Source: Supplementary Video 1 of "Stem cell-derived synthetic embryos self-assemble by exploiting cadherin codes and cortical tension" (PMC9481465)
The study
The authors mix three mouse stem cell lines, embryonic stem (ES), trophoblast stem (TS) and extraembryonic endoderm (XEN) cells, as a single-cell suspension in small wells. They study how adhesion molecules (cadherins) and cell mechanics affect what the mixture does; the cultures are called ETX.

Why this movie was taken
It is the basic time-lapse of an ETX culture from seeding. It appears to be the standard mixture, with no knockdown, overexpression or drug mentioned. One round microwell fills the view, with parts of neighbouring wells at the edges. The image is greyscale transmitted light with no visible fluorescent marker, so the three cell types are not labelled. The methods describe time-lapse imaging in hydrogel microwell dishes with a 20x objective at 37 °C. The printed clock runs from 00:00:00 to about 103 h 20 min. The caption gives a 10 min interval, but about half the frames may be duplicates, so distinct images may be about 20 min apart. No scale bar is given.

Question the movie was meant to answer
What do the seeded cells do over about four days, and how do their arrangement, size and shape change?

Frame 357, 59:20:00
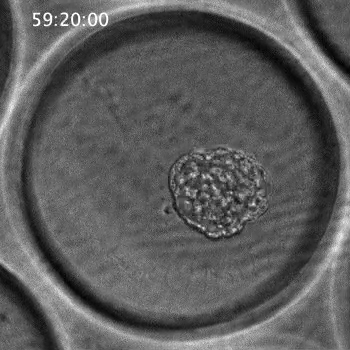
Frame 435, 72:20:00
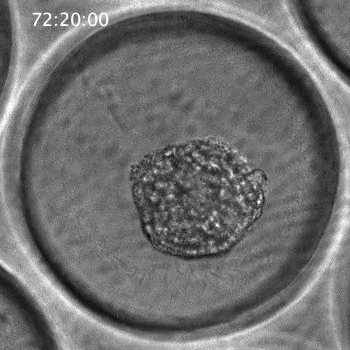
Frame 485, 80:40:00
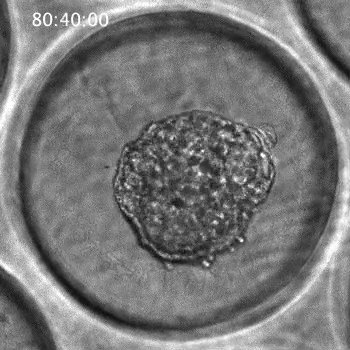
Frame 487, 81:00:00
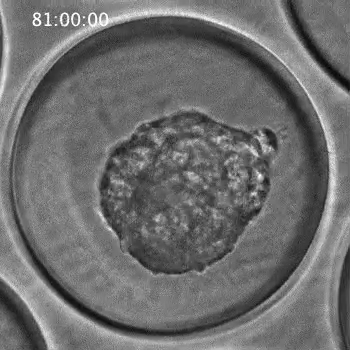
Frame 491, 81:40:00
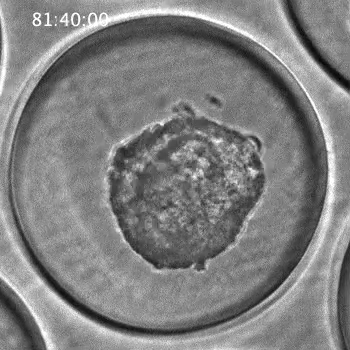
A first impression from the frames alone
The aggregate repeatedly swells slowly and collapses abruptly while still growing overall. Seen: the footprint expands over one to several hours, then loses roughly 10 to 35% in 20 to 80 min, at least a dozen times. Clear losses come at 60:00, 61:40, 70:40, 76:40, 81:40, 84:20, 91:00 and 99:40. At 84:20 and 91:00 the outline draws in all round and surface landmarks stay on the same flanks, which argues against turning. Established: fluid-filled epithelial structures such as blastocysts can collapse and refill, and inflated ETX-like structures are reported (papers cited in the notes). Inference: fluid held under a sealing outer layer leaks or is squeezed out by surface contraction. Cell death and division are too slow to explain it. The background describes aggregation and sorting, not a pulsatile volume cycle, and the cycle would bias any single-time-point measurement of size or shape.

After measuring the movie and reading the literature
Synthetic mouse embryo repeatedly swells and suddenly shrinks
In the one movie available, a mouse embryo-like structure grown from three stem cell types swelled slowly and then shrank quickly 18 times in 45 hours while still growing overall, losing 8 to 33% of its outline area each time; escape and refilling of internal fluid is the likely but untested cause.

The cause could not be tested here: the movie has one view, no height and no label, and the paper has no second movie. What follows separates what is seen in one structure from what is inferred.

Seen. For about two days the cells gather, round up and grow. From about 57 h growth is no longer smooth. The outline enlarges over one to a few hours and then draws in, while area still doubles about every 14 h. I counted 18 drops of 8% or more between 56 and 101 h (18, 18 and 20 at three thresholds); 13 of 18 fall within one 20 min step and 8 of 18 lose 14% or more. The largest are 33% at 84:20 and 27% at 91:00. The median interval is 2 h with no fixed period, and recovery takes 0.7 to 3.3 h. Slow-rise, fast-fall asymmetry is far beyond what symmetrical measuring error gives.

Both axes shorten in 16 of 18 drops, which a simple tilt does not produce; the exceptions are 58:00 and 60:00. The surrounding field was steady in 5 of 7 drops tested, including the two largest; 81:40 and 99:40 are weaker, and 11 were not tested. Nearly all directions move inward in the two largest, and about four fifths in two others. By eye, surface landmarks keep their flanks and bright pockets shrink in the two largest.

Inferred. Loss and refilling of internal fluid is the likeliest cause. The paper shows cavities inside fixed structures from days 2-3 under a XEN coat. Against it, brightness follows area well only after 81 h (0.84, but 0.39 before), and darkening could also mean thickening, so rounding up at constant volume stays open. The neighbour at the frame edge does not shrink at 91:00, but it retreats near two other drops, so a dish-wide influence is not excluded. Leak, rupture or contraction, the compartment emptied and a sealing XEN layer are all untested.

The source text has no such terms, and its size plots are averages at fixed times. The nearest paper opened reports repeated swelling and sudden collapse in pancreas organoids, attributed to osmotic pressure and rupture; blastocysts behave likewise. Only the setting is new: one well-measured ETX structure. Volume imaging of many structures with a dye in the medium would decide it.

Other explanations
1. Rounding up or flattening at constant volume, about 13%. For: darkening fits a thicker object. Against: at 84:20 height would have to rise about 50% in 20 min. Not excluded without z data.
2. Event affecting the whole dish (osmotic, temperature, light, handling), about 7%. Against: neighbour patch does not fall at 91:00. For: neighbour retreats at 83:00-83:40 and 95:40-96:20, and 81:40 follows the 81:00 stage and exposure change. Phototoxic weakening cannot be tested.
3. Rolling or tilting, about 4% as the main cause of the larger drops, perhaps 30% for some small early ones. Against: both axes shorten in 16 of 18. For: one axis only in 2 of 18 (58:00, 60:00), and centroid shifts in a few.
4. Focus, stage or segmentation artefact, about 1% for the main drops: three thresholds agree, visible by eye, optics steady in 5 of 7 tested; 11 events not tested for focus.
5. Cell death or shedding: too slow, and refilled within hours (inference).

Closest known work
Nearest, opened: PMC7903752. Pancreas and cholangiocarcinoma organoids inflate, suddenly collapse to about initial size and expand again; modelled as osmotic pressure, shell rupture and leakage. Same: slow swelling, abrupt collapse, repetition during growth. Differs: single-layered organoid. What is left as new: only the setting, one multi-tissue ETX structure, with measured sizes and intervals.
PMC6993169 (opened): human blastocyst collapse and contraction; recounts rabbit blastocysts that repeatedly contract and re-expand and mouse blastocyst contractions. Differs: blastocoel under trophectoderm, earlier stage.
PMC7883308 (opened, passages only): an inflated iETX and one in the process of inflating at day 4. Differs: no collapse or cycle in the passages read.
PMC6008045 (abstract only): zebrafish endolymphatic sac, slow inflation and rapid deflation.
PMC9534772 (opened, word search only): no match for inflation, collapse, oscillation or pulsation.
Ten searches returned no report of the cycle in ETX or egg-cylinder embryos; they match only titles and abstracts.

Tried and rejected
Two segmentations leaked into the rim and fringes and were discarded. Tested and rejected as the main cause of the larger drops: threshold dependence (3 of 3 thresholds), loss of knobs and debris, simple tilt (both axes shorten in 16 of 18), focus and scale change (steady in 5 of 7 tested). Drops before 56 h (45.3, 46.3, 49.3 h) were not used: thresholds disagree and debris joins the mask. The neighbour as a repeat or a control was tried and is inconclusive. The 98.3-99.7 h drop is kept with caution.

